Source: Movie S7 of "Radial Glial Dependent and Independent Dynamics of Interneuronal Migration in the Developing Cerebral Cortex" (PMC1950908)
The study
The authors image living slices of embryonic mouse cortex to follow interneurons, which come from the ganglionic eminence, together with radial glia, whose long processes span the cerebral wall.

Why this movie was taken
It is one of several examples of interneurons meeting radial glial processes. Embryos are Dlx5/6-cre-IRES-EGFP, day 16; interneurons from the ganglionic eminence express EGFP (green). A BLBP promoter-DsRed2 plasmid was electroporated, labelling many but not all radial glia (red), so unlabelled glia may also be present. Coronal slices (200 µm) from medio-dorsal cortex were imaged by confocal microscope with a 20× objective. Single panel, merged colours. Yellow and blue asterisks mark the interneurons of interest; a white arrowhead in the last frame is not explained. The movie covers 7.2 h in 41 frames; frame interval and scale are not stated. The text cites it when discussing the intermediate zone, but layers and orientation are not labelled in the frames.

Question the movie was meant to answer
How do the marked interneurons move over time, and does their movement differ when they are near or touching radial glial processes?

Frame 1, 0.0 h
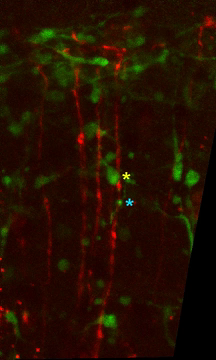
Two migrating systems share this slice of embryonic cortex. Radial glia are progenitors whose processes span the wall; known from other work, they guide newborn excitatory neurons. Interneurons arrive from the ganglionic eminence by a different route, mostly tangentially. Each extends a branching leading process that samples its surroundings, then pulls its nucleus forward in steps. The experiment asks whether these cells also respond to glial processes, by pausing, turning or travelling along them.

At the start, several DsRed2-labelled glial processes run roughly parallel, with swellings along their length. They bend or branch at one end, where EGFP-positive interneurons lie elongated across them; this is probably the pial side and marginal zone, though layers are unmarked. Deeper interneurons are more varied: some look rounded, while one near the edge of the imaged field is stretched along the radial axis with a tapering process.

The yellow-marked interneuron has a plump soma against a glial process, and a short tapered process already reaches toward the adjacent one. The blue asterisk marks a much smaller EGFP-positive spot on the same process, with a faint thread nearby, perhaps a process tip or a cell mostly out of the plane. Overlap in one frame cannot prove adhesion, and unlabelled glia may touch other cells, so movement is the test.

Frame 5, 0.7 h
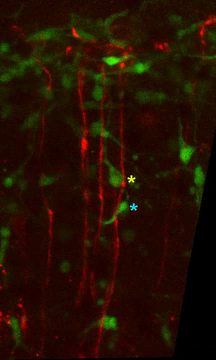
The blue-marked interneuron is bringing its cell body to the glial process while the yellow-marked one holds its place. The blue-marked spot enlarges steadily into a soma, and its faint thread thickens into a process that crosses the labelled glial process toward the neighbouring one. This favours a cell mostly out of plane at first over an isolated process tip. Its nucleus is probably moving along its own process from another depth, though focus drift could contribute. Crossing the glia argues against simple guidance along it so far.

The yellow-marked soma stays beside the same glial process, but its tapered process lengthens to meet the adjacent one, and by 0.7 h a thin EGFP-positive strand continues along that process toward the pia. Part of the strand could belong to a neighbouring interneuron there. The cell is not idle, although staying put does not yet show adhesion.

Near the edge of the imaged field, away from bright glia, the radially stretched interneuron shows a likely nucleokinesis step: a swelling ahead of its soma, then a compact soma displaced toward the pial side between 0.4 and 0.5 h. Slice conditions therefore permit migration.

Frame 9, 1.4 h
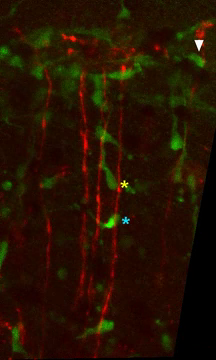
The blue-marked interneuron is hauling its cell body across one glial process toward the next, in a way that fits nucleokinesis. Its leading process reaches the neighbouring DsRed2-labelled process by about 0.9–1.1 h, and a faint extension then continues beyond it. The thick segment behind the tip shortens as the soma fills it, so that by 1.4 h most of the cell lies between the two glia. Probably actomyosin contraction behind the nucleus and microtubule pulling ahead of it drive this advance, though neither is labelled. The cell crosses without an obvious long stop, so contact alone does not arrest it.

The yellow-marked soma barely travels but slims from plump to spindle-shaped, and the EGFP-positive strand from its tip still lies along the adjacent glial process. This may be preparation for radial movement, with adhesion still unproven. A neighbour on the pial side is crossing that same glial process: its leading process already touches the next one, and by 1.4 h its soma straddles the first.

Near the pia, the arrowhead marks, from 1.1 h, an interneuron entering tangentially toward another labelled glial process; its soma reaches that process by 1.4 h.

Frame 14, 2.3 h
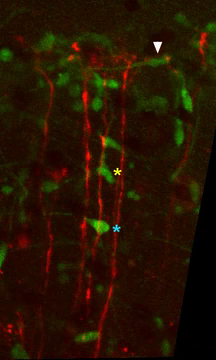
Interneurons advance here in saltatory steps, and glial contact seems to go with either brief pauses or onward crossing. The blue-marked cell first gathers into a compact soma between two glia while its leading process reaches a third. After 2.0 h the soma follows, straddling the middle process by 2.3 h, so it still moves from glia to glia rather than along one. A deeper interneuron likewise crosses its glial process completely.

The yellow-marked soma has left its original process and drawn up against the adjacent one as its leading process shortened. This supports preparation for movement and weakens firm adhesion.

The arrowhead-marked cell moves on tangentially, holds as a rounded soma beside a small DsRed2-positive glial segment from about 1.6 to 2.2 h, then elongates past it, following its long leading process. Contact may slow it, but a rest of about half an hour is ordinary: ganglionic eminence interneurons in culture pause for roughly that long between nuclear steps [PMC7642122].

Near the edge of the imaged field, another interneuron climbs pialward roughly parallel to a faint labelled process, overtaking its neighbour; a swelling ahead of its soma at 2.2 h precedes a jump. Glial guidance is possible there.

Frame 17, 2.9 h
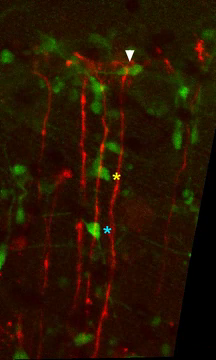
Several interneurons now pass their nuclei across radial glial processes, so contact with labelled glia does not act as a barrier. The arrowhead-marked cell had already laid its leading process past the next glial process. Its soma closes the gap by 2.7 h and by 2.9 h straddles the process as two lobes, consistent with a nucleus being drawn into a swelling ahead of it. Just deeper, another two-lobed cell completes the same manoeuvre: its trailing lobe shrinks as the leading one fills, leaving the soma on the far side.

The blue-marked soma shifts most of its mass past the middle process by 2.5 h and then stops, with its rear still overlapping that process and its tip at the next. A fine process extends from its deep end, perhaps a branch testing another direction or a trailing process.

The yellow-marked soma barely advances, but dimmer EGFP signal appears on the far side of its glial process from 2.5 h and spreads across and pialward along it. This is probably its own process expanding before a nuclear step, though an overlapping cell is possible.

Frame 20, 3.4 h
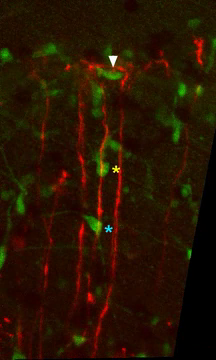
The arrowhead-marked interneuron finishes hauling its nucleus past the glial process. Its soma still overlaps the process at 3.1 h, touches it only with its rear at 3.2 h, and lies fully beyond it by 3.4 h, stretched beneath tangentially running DsRed2-labelled branches, probably glial endings. It crossed without a long stop and kept its heading, although these branches could offer a tangential surface to follow.

The blue-marked cell is pausing, and has not advanced since about 2.5 h. Its soma tapers toward the next glial process while its rear still overlaps the middle one. The fine process from its deep end persists through 3.4 h, so the cell keeps a second extension out during the pause.

The yellow-marked soma draws up onto its glial process and shifts slightly pialward, with EGFP signal extending ahead. This fits a slow start to either crossing or radial movement, but the displacement is small. A neighbour bridging two glia also barely moves, though by 3.4 h a small swelling lies on its leading process beyond the far glial process, which may prepare a step that way. Cells meeting glia therefore behave differently at the same time.

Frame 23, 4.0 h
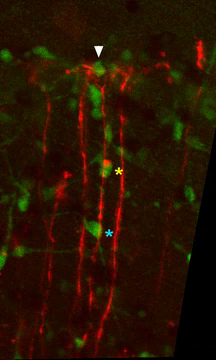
The EGFP-positive neighbour between two glia becomes two bodies heading different ways, and these are probably two interneurons. At 3.6 h a second lobe sits at the neighbour's rear, on the middle glial process, and together they carry about half as much EGFP signal again as the neighbour did at 3.2 h. This fits another cell arriving from a different depth. By 4.0 h the second body is a slim spindle moving pialward along the middle process. The original soma meanwhile straddles the far glial process, as its long-standing leading process predicted, and only a thin strand links the two. The climber is a candidate for glial guidance, but its origin is unseen; a single cell turning is less likely.

The arrowhead-marked interneuron advances once, rounds up by 3.6 h and then nearly stops among the tangential glial branches, through contact or a normal rest.

The yellow-marked soma stays put on its glial process, with a short process pointing away on the far side. A DsRed2 bulge overlies it at 4.0 h only, of unclear cause. The blue-marked cell still pauses. On the opposite side of the field from its obliquely cut border, a deeper soma appears on a long tangential process that crosses one glial process to reach the next.

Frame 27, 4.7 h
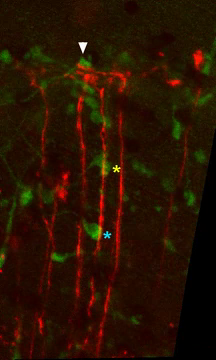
The arrowhead-marked interneuron ends its rest and resumes tangential migration. It stays rounded among the glial branches until about 4.3 h, then elongates across them and lies on their pial side by 4.7 h, so contact delayed it at most temporarily. The branches may serve as a track, though a new nuclear step would look the same.

The deeper interneuron on the long tangential process advances quickly until its soma overlies the first glial process at 4.3 h, then slows to less than half that speed and is just beyond by 4.7 h. Its leading process, still at the next glial process, shortens as the soma approaches. Slowing at contact fits transient adhesion, but so brief a delay could be an ordinary rest.

The two bodies that parted near the middle glial process are now clearly separate. The bridging neighbour has cleared the far glial process by 4.1 h and moves away inward, while the climber creeps pialward along the middle one, supporting guidance of that cell only.

The blue-marked soma remains paused. The yellow-marked cell begins to shift EGFP signal to the far side of its glial process, behind its pointed process there; the DsRed2 bulge on it was gone by 4.1 h. Near the edge of the imaged field, a stationary interneuron extends a thin pialward process, probably before its next nuclear step.

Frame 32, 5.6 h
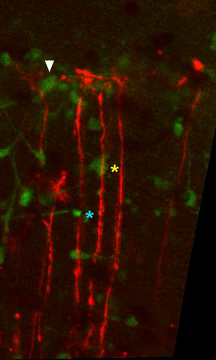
The blue-marked interneuron ends a pause of nearly three hours with an abrupt departure. Its soma stays against the middle glial process through 5.4 h while its leading process brightens and a small swelling forms on it at the next glial process from 5.2 h. By 5.6 h the soma has left, and a small bright body sits at that swelling, with a faint remnant behind. Rapid nucleokinesis fits, although so small a profile suggests that much of the cell lies out of plane. Cultured interneurons usually rest about half an hour between steps [PMC7642122], so this pause looks unusually long and contact could have prolonged it.

The yellow-marked cell passes slowly across its glial process: between 4.7 and 5.6 h its EGFP signal moves from mostly on one side to mostly on the other. It keeps contact while crossing, unless a dimmer overlapping cell is replacing it in view.

The arrowhead-marked interneuron elongates by 5.0 h, then follows its leading process beyond the glial branches to reach another glial process by 5.6 h. They were no lasting trap.

The deeper interneuron, heading the opposite way, reaches its second glial process by 5.0 h, then stalls against it for about half an hour while its leading process extends past the next, within the range of a normal rest. The climber follows the middle glial process to the branches, supporting guidance.

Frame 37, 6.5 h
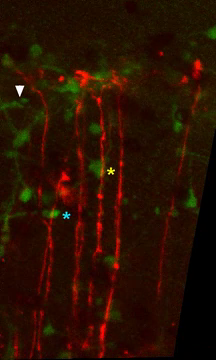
The blue-marked and deeper interneurons alternate rests with fast nuclear steps in opposite directions, but not every glial process stops them. The blue-marked soma stays compact against its glial process until 5.9 h, jumps along its leading process by 6.1 h, and by 6.5 h overlaps the next glial process while its leading process continues beyond. The deeper cell leaves its glial process by 5.8 h, meets the visible end of the middle one, and is past it by 5.9 h without a visible stop. It reaches a further glial process by about 6.1 h and stays there. Rests at glia keep transient adhesion possible, but the passed process weakens it, and step length could coincide with glial spacing.

The arrowhead-marked interneuron crosses its glial process by 5.9 h while turning inward, then sends EGFP-positive processes tangentially again. Its soma dims as it nears the edge of the field, so whether it also leaves the focal plane is uncertain. The inward turn may be brief steering by the glia, or branch selection by the cell itself.

The yellow-marked soma, now mostly on the far side of its glial process, still touches it, so contact duration varies greatly between cells.

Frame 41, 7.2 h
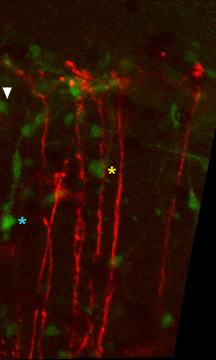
The blue-marked interneuron makes another rapid nuclear step, and this one ends away from labelled glia. Its soma leaves the glial process by 6.7 h, stretches along the leading process at 6.8–7.0 h, and rounds up by 7.2 h where that process meets radially running EGFP-positive processes. It passes a second labelled process with no visible long stop. This further weakens the idea of a stop at each glial process, although unlabelled glia may hold it now; a rest at a branch point before choosing direction is also possible.

A neighbouring round interneuron elongates by 6.8 h and turns pialward as a spindle along those processes, so radial travel does not require visible DsRed2-labelled glia.

The deeper interneuron instead inches across its glial process, straddling it before reaching the far side, which still fits transient adhesion. The yellow-marked soma rounds up against the far side of its glial process and stays there to the end. The arrowhead-marked cell reaches the edge of the field. Overall, glial contact is compatible with crossing, pausing or guidance.

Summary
EGFP interneurons migrate by extending a leading process and then pulling the nucleus after it in steps, through an array of DsRed2-labelled radial glial processes. The blue-marked cell crosses successive glia from 0.7 h, pauses against the middle process from about 2.5 to 5.4 h, then departs quickly, stepping again at about 6.1 h and 6.7–7.2 h. It finishes several glia away. The yellow-marked cell shifts from one glial process to the adjacent one by 2.3 h, then passes slowly to its far side, mostly between 4.7 and 5.6 h, and ends rounded against it. The arrowhead-marked cell travels tangentially near the probable pial side, slows among the glial branches from about 3.6 to 4.3 h, resumes, and turns inward late. A neighbour bridging two glia clears the far one by about 4.1 h and moves on, while a second body, probably another cell, climbs pialward along the middle process. A deeper cell crosses in the opposite direction. Glial contact is therefore followed by crossing, pausing or radial travel, possibly through reversible adhesion.

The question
Partly answered. The blue-marked cell's pause of nearly three hours beside the middle process, and the yellow-marked cell's several hours in contact with its second one, suggest that contact can hold interneurons. The shorter rests near glia, about half an hour (arrowhead-marked 1.6–2.2 h, deeper cell 5.0–5.6 h), match the pauses between nuclear steps reported in culture, where control interneurons average about 31 minutes [PMC7642122], so they need no glial explanation. Contact does not hold cells reliably: the blue-marked cell passes glia without a long stop before 1.4 h and after 6.7 h, and the deeper cell passes the end of the middle process by 5.9 h. The climber along the middle process (3.6–5.4 h) suggests guidance, but no cell is clearly seen turning from crossing to climbing on it. Unlabelled glia, uncertain depth and the lack of a contact-free comparison group prevent proof of adhesion.

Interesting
First, interneurons cross the same glial array in opposite directions (blue-marked and deeper cells, 5.6–7.2 h). Direction may therefore depend on each cell's own state or layer-specific cues. The opposition is clear, the cause unknown. Tracking many cells by depth and birthdate would test it.

Second, the leading process often reaches the next glial process well before the soma moves, as in the blue-marked cell at 2.3 h, and a swelling sits at the next glial process just before its jump (5.2–5.4 h). Glia may provide anchorage for nuclear pulling. Confidence is moderate to low, because step length may simply match glial spacing. Imaging the centrosome and myosin, and comparing steps with randomised glial positions, would help.

Third, cells meeting the same middle glial process differ: the yellow-marked cell takes hours to pass it, the blue-marked cell stalls there and then leaves fast, and the climber travels along it. They may differ in subtype or adhesion molecules, or the dimming yellow-marked cell may be unhealthy or partly replaced in view by an overlapping cell. The difference is clear, its cause a guess. Subtype reporters, viability dyes, and disrupting cadherins or connexins in interneurons or glia separately would discriminate.

